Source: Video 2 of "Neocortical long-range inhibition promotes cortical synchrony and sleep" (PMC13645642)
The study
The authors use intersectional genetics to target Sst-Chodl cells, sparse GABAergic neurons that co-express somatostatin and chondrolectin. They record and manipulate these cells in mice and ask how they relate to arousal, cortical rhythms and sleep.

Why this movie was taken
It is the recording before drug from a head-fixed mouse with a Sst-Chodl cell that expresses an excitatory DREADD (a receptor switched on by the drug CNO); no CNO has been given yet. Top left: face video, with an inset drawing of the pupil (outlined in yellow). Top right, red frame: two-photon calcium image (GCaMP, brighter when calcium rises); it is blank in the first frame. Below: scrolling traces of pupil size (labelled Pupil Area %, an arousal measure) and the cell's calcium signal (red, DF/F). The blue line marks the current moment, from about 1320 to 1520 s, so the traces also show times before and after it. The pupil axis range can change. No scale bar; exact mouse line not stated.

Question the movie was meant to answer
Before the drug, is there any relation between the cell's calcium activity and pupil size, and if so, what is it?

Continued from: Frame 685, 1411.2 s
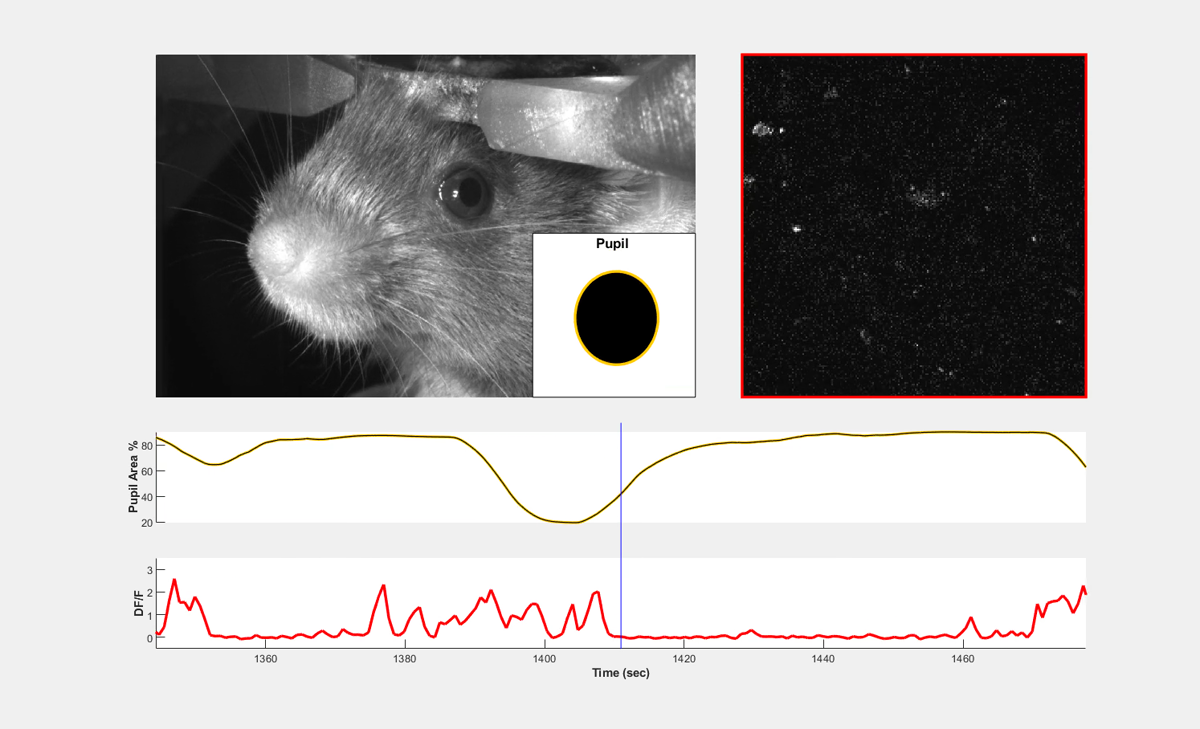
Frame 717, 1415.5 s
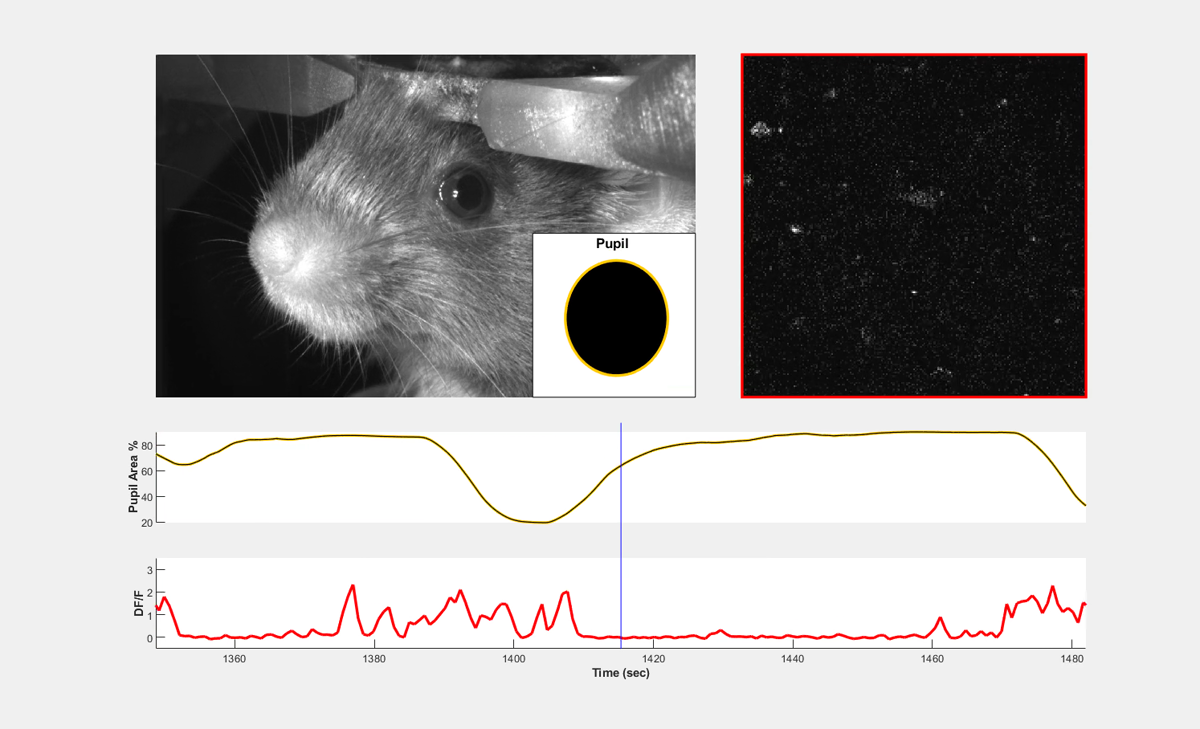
The mouse continues to rearouse and the Sst-Chodl neuron stays silent, at least to GCaMP. Its pupil widens from about 42% to 65%, quickly until about 1413.5 s and then more slowly, while DF/F holds near zero and the central soma remains a dim outline.

This makes the direction effect clearer: at roughly this pupil size on the way down, near 1392 s, the cell's calcium was about 2. A pupil that lags behind cortical state could produce such a difference. In other work on mouse cortex, somatostatin cells as a broad group favour constriction, while VIP interneurons, which inhibit many of them, favour dilation. Similar inhibition, or noradrenergic or cholinergic tone, may hold this cell down, but neither is measured here.

The trace ahead shows sustained calcium resuming near 1470 s, slightly before the next constriction, so the order seen near 1385 s appears to repeat.

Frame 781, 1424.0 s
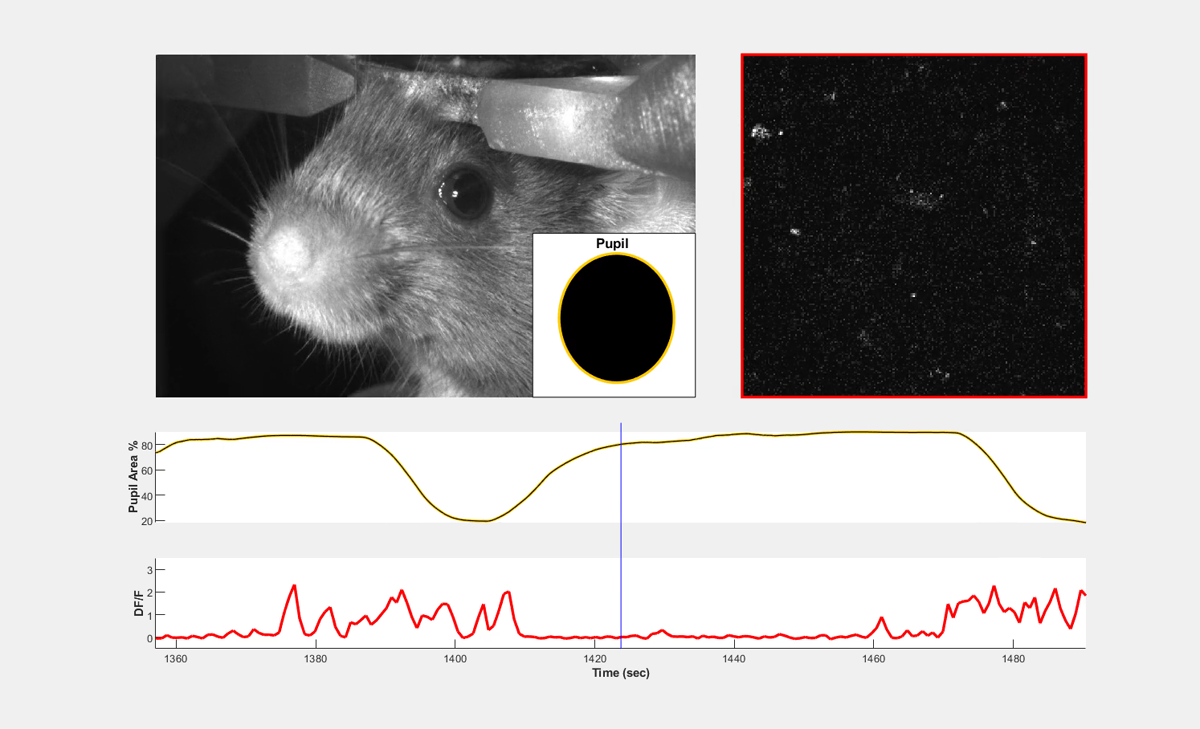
The mouse completes most of its rearousal and becomes more active in the face, while the Sst-Chodl neuron stays silent to GCaMP. Its pupil widens from about 65% to 81% and is levelling off, DF/F holds at zero and the central soma remains a dim outline. The whiskers make a short movement near 1420 s, and from about 1422 s the snout shifts and blurs with them.

This order is informative: calcium had reached baseline by about 1410 s, some 12 s before this larger movement. Sustained facial movement is therefore not needed to silence the cell, and neither the whisker movement nor the later bout visibly excites it. A brain-state change that begins before the main movement, probably involving neuromodulatory tone or local inhibition, fits better than a motor signal, although small whisker movements do accompany the rearousal.

The trace ahead shows an isolated transient near 1461 s with the pupil at about 90%, before sustained activity near 1470 s. That echoes the early transients near 1377 and 1382 s, making it somewhat less likely that those were unrelated to the constriction that followed.

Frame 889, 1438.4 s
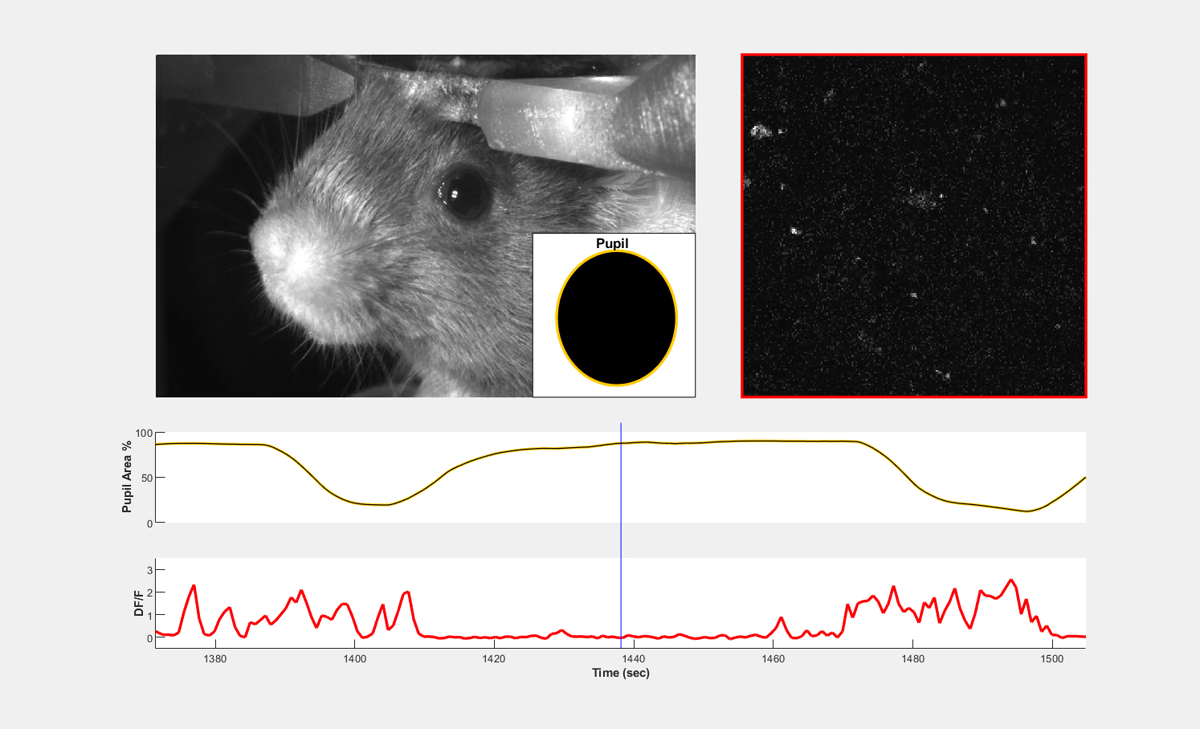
The mouse settles back into high arousal, and the Sst-Chodl neuron stays nearly silent to GCaMP apart from a DF/F bump of about 0.3 near 1430 s. The central soma brightens slightly with that bump, by about half of its resting level, so it is probably a few spikes rather than noise, and the pupil does not dip. The pupil pauses near 82-83%, then widens to about 88% from about 1434 s, and the snout shifts and blurs again at the end. Calcium does not respond to this second small rise, so the cell is probably already held down and further arousal has little left to suppress, at least as calcium can show.

The trace ahead now covers the end of the next episode. Calcium peaks at about 2.5 near 1494 s and has begun falling before dilation starts near 1497 s, but it does not reach baseline until about 1500 s. The decline starts earlier relative to the pupil than near 1408 s, yet in both episodes activity outlasts the start of dilation by a few seconds.

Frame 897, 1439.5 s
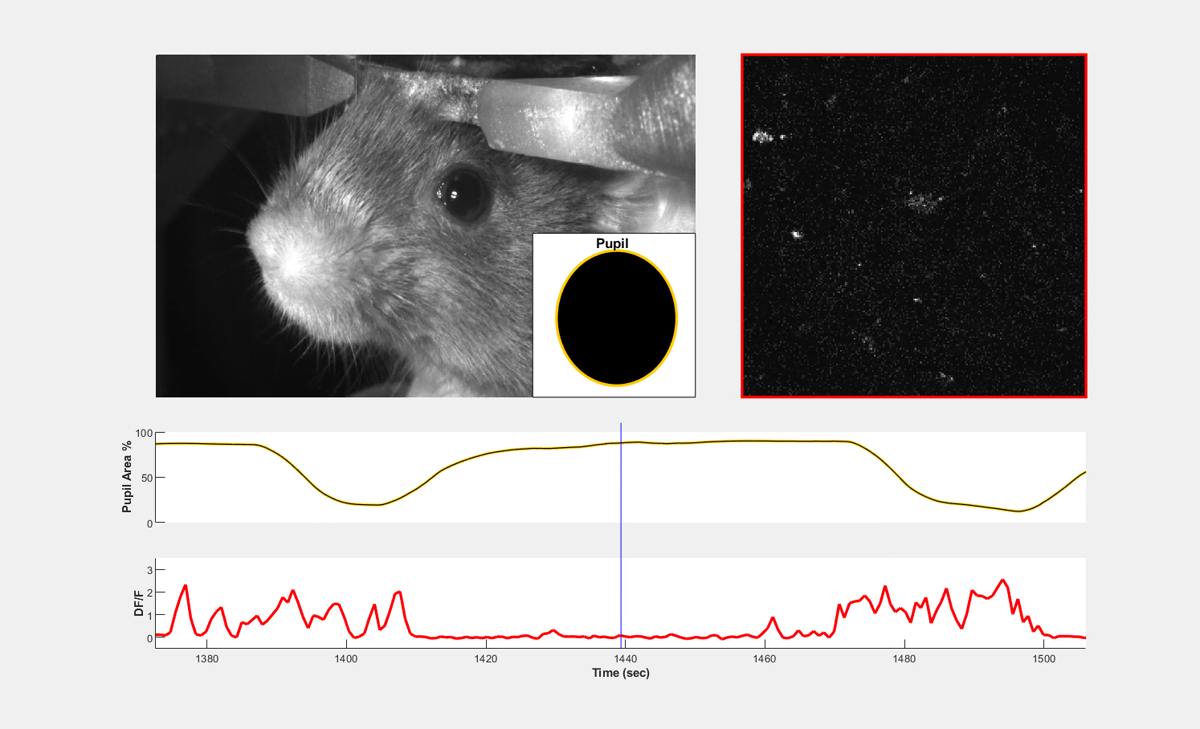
The mouse moves its face vigorously while highly aroused, and the Sst-Chodl neuron does not respond. The snout and whiskers move throughout this second: the snout and cheek blur at about 1438.8 s, and when the snout is sharp again it is held in a different position. Sniffing and whisking are likely parts of this. The pupil stays near 88% and DF/F near zero. The central soma's dim outline remains in view, so the cell has not simply moved out of the focal plane.

Calcium evoked by the movement could take a moment to appear in GCaMP, but the trace ahead stays almost flat for several seconds, with only a small bump near 1446 s. This supports the earlier view that facial movement does not excite the cell. It cannot show whether movement inhibits it: in other work, active states recruit VIP interneurons that inhibit many somatostatin cells (PMC5854659), but calcium here is already at its floor.

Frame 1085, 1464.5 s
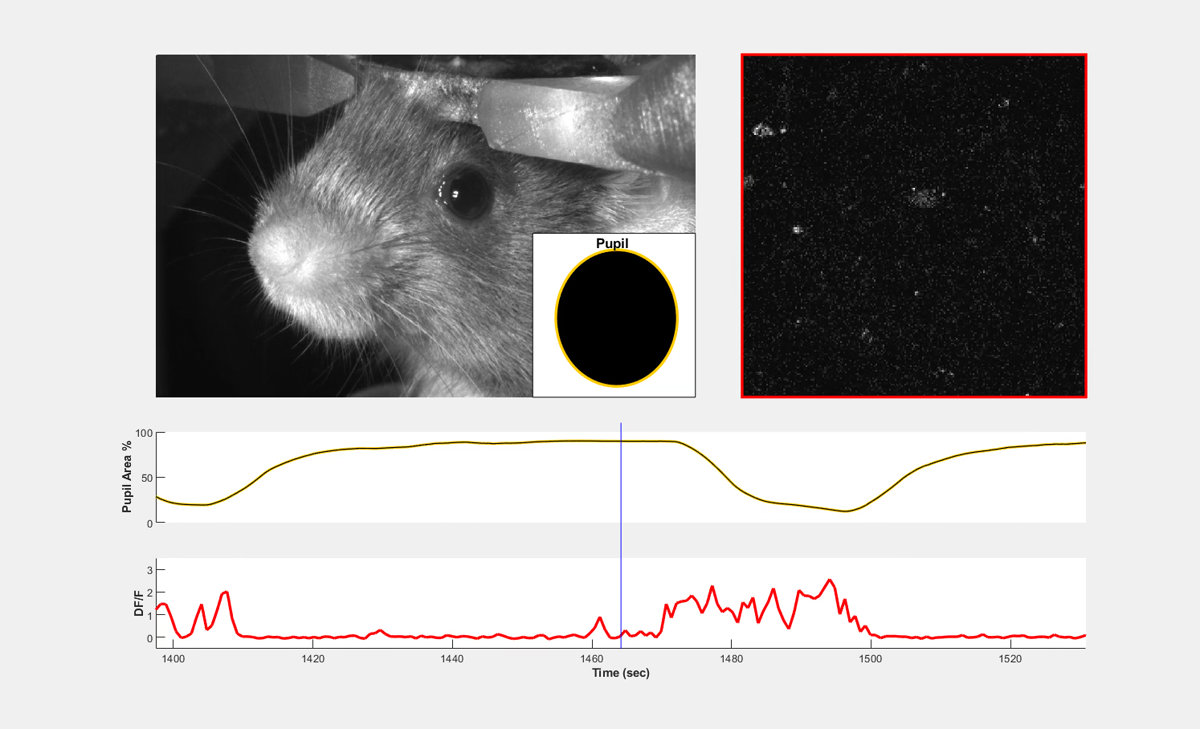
The Sst-Chodl neuron ends about 50 s of near-silence with one modest transient, while the mouse's pupil stays at its widest. DF/F rises to about 0.9 near 1461 s and is back near baseline within about 2 s, followed by a bump of about 0.3. The pupil holds near 90%, so a wide pupil does not fully prevent firing. The central soma brightens to more than twice its resting level and fades again while its neighbours stay much the same, which confirms a real transient in the recorded cell.

The mouse first keeps moving its snout and whiskers until about 1445 s, with calcium flat throughout, and after small twitches up to about 1450 s the face is still. Quiet behaviour therefore precedes the transient by about 10 s, so stillness alone does not promptly release the cell. Cortex may be starting to leave its aroused state, with brief lapses in suppression letting the cell fire before the pupil responds, but one small transient could also be chance.

The trace ahead shows sustained calcium from about 1470 s, about two seconds before constriction, so the cell again leads.

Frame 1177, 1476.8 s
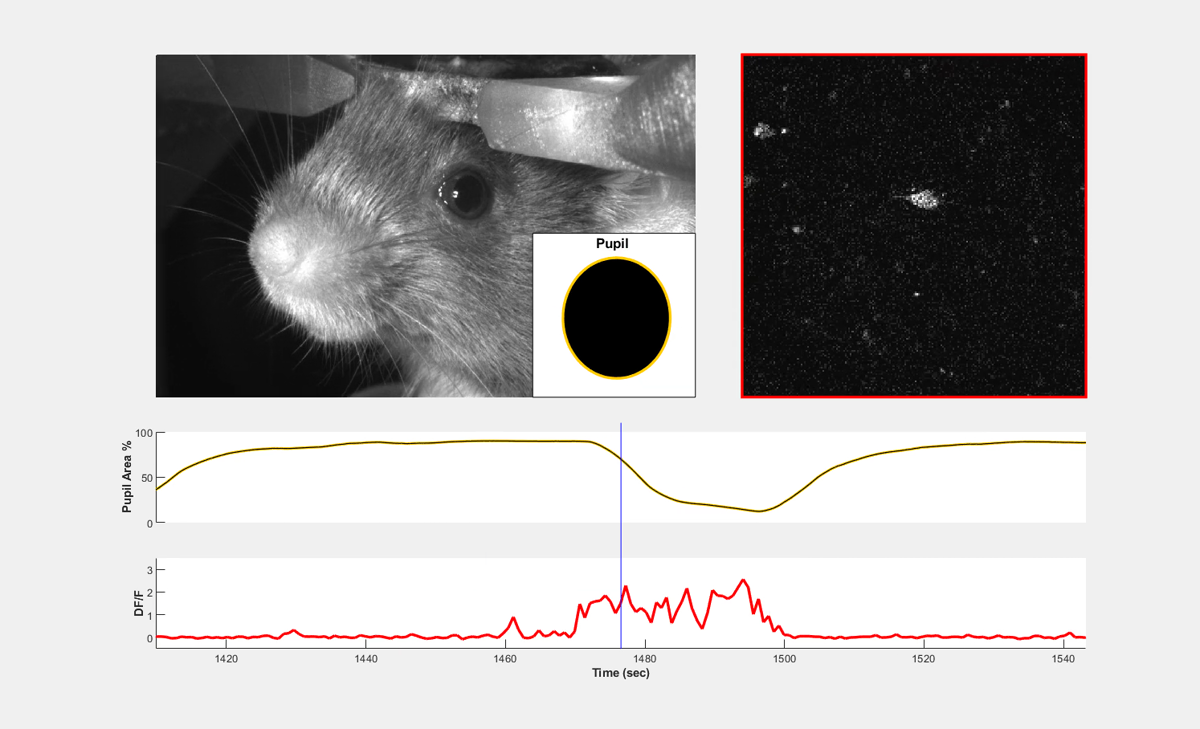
The Sst-Chodl neuron switches from isolated firing to sustained activity, and the mouse's arousal begins to fall about two seconds later. DF/F stays near baseline until about 1470 s, climbs to about 1.3 within roughly a second, then fluctuates between about 1 and 1.8 without returning to baseline. The pupil holds near 90% until about 1472 s, then shrinks to about 70%. The central soma brightens and a fine process shows beside it, while its neighbours stay much the same.

Continuous calcium implies repeated spiking, probably as cortex enters a quieter, more synchronized state. Sustained activity has now begun about two seconds before constriction in both large episodes, though not in the brief dip near 1353 s, where only a modest transient led and the main burst followed constriction onset. Two cases make a chance order less likely without excluding it. The short lead could come from a shared neuromodulatory change reaching cortex before the slow iris, and the pupil trace looks smoothed, so its exact length is uncertain. Apart from a short whisker twitch near 1465.6 s, more than four seconds earlier, the face is still, so no movement explains the onset.

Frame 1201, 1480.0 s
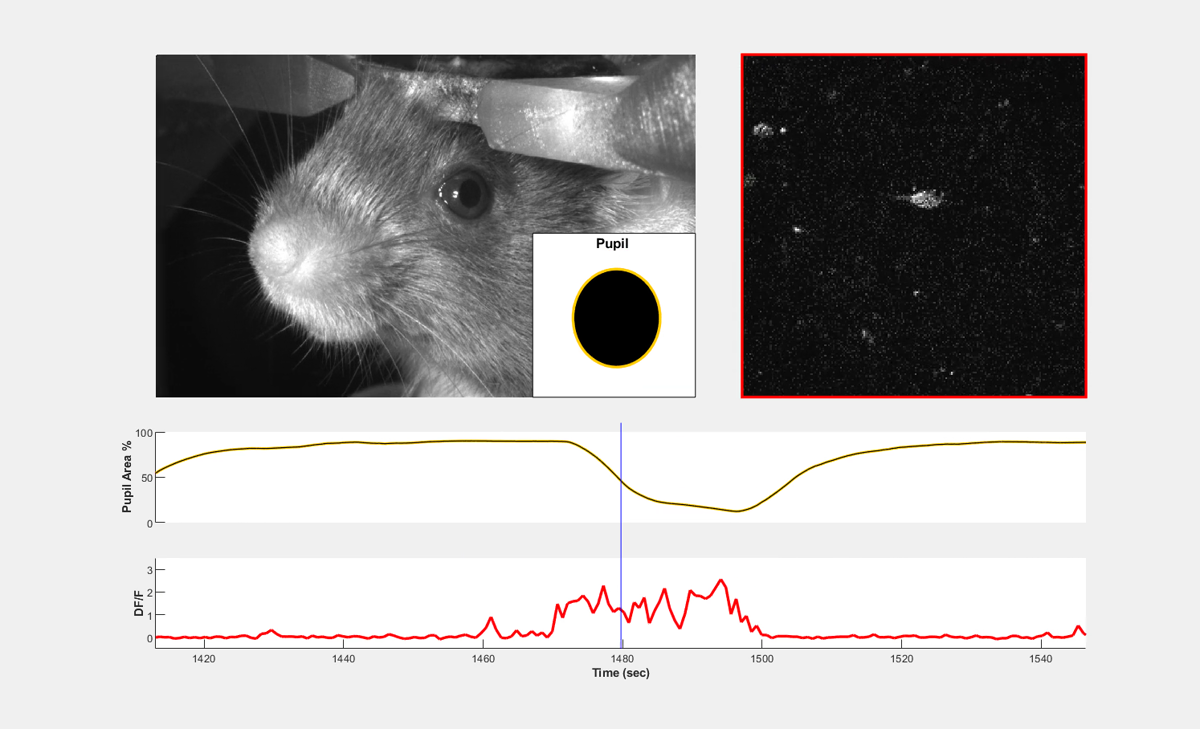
The mouse's arousal keeps falling quickly, and the Sst-Chodl neuron keeps firing without tracking the speed of that fall. Its pupil shrinks smoothly from about 70% to 47%, while calcium peaks near DF/F 2.3 at about 1477.5 s, drops to about 1.2 within a second or so and then levels off. The central soma flares with this peak and a process stays visible beside it, while its neighbours stay much the same and the face is still.

In the previous large episode, the pupil shrank about as fast while calcium fell to roughly 0.5. Similar constriction with different calcium argues against this one cell setting the iris's pace, and fits a shared brain-state change with faster cortical input shaping each bout.

The trace ahead shows activity lasting to the pupil's minimum near 13%. Across the three episodes, deeper dips come with longer firing, so the cell may report how long low arousal lasts better than momentary pupil size.

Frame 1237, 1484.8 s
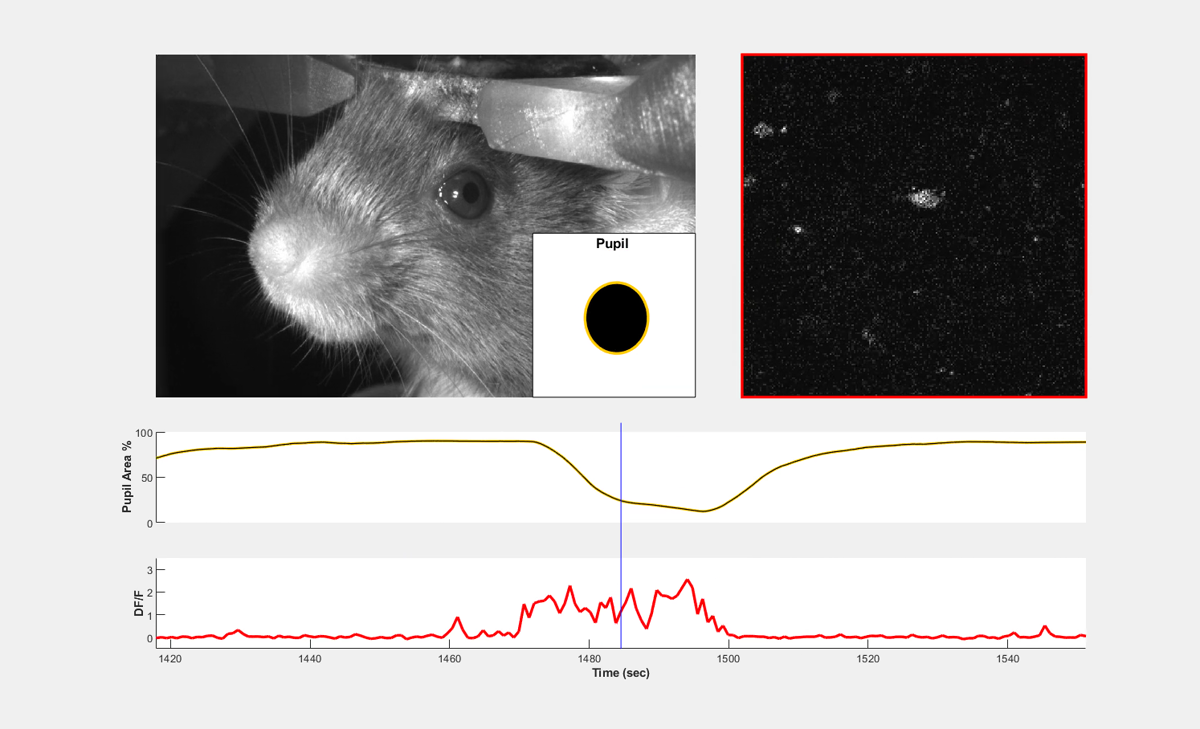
The mouse reaches a low-arousal plateau, and the Sst-Chodl neuron keeps firing in short bouts even as the constriction slows. Its pupil shrinks from about 47% to 24%, with most of the speed lost by about 1483 s. Calcium dips to about DF/F 0.7 near 1481 s, climbs in steps to about 1.7 near 1483 s, falls to about 0.7 a second later and is rising again. The central soma stays visible and varies in brightness, while the face is still.

Firing that outlasts the fast phase suggests the cell follows the low-arousal state rather than the speed of entering it. Calcium never reaches baseline between bouts, so spiking probably recurs before GCaMP has fully decayed. The bouts may follow slow waxing and waning of synchronized cortical input, but GCaMP would blur faster delta-range rhythms, and no EEG is shown here to test this.

In the trace ahead, the pupil only creeps down to its minimum while calcium rises to its highest peak of the episode, which strengthens this reading.

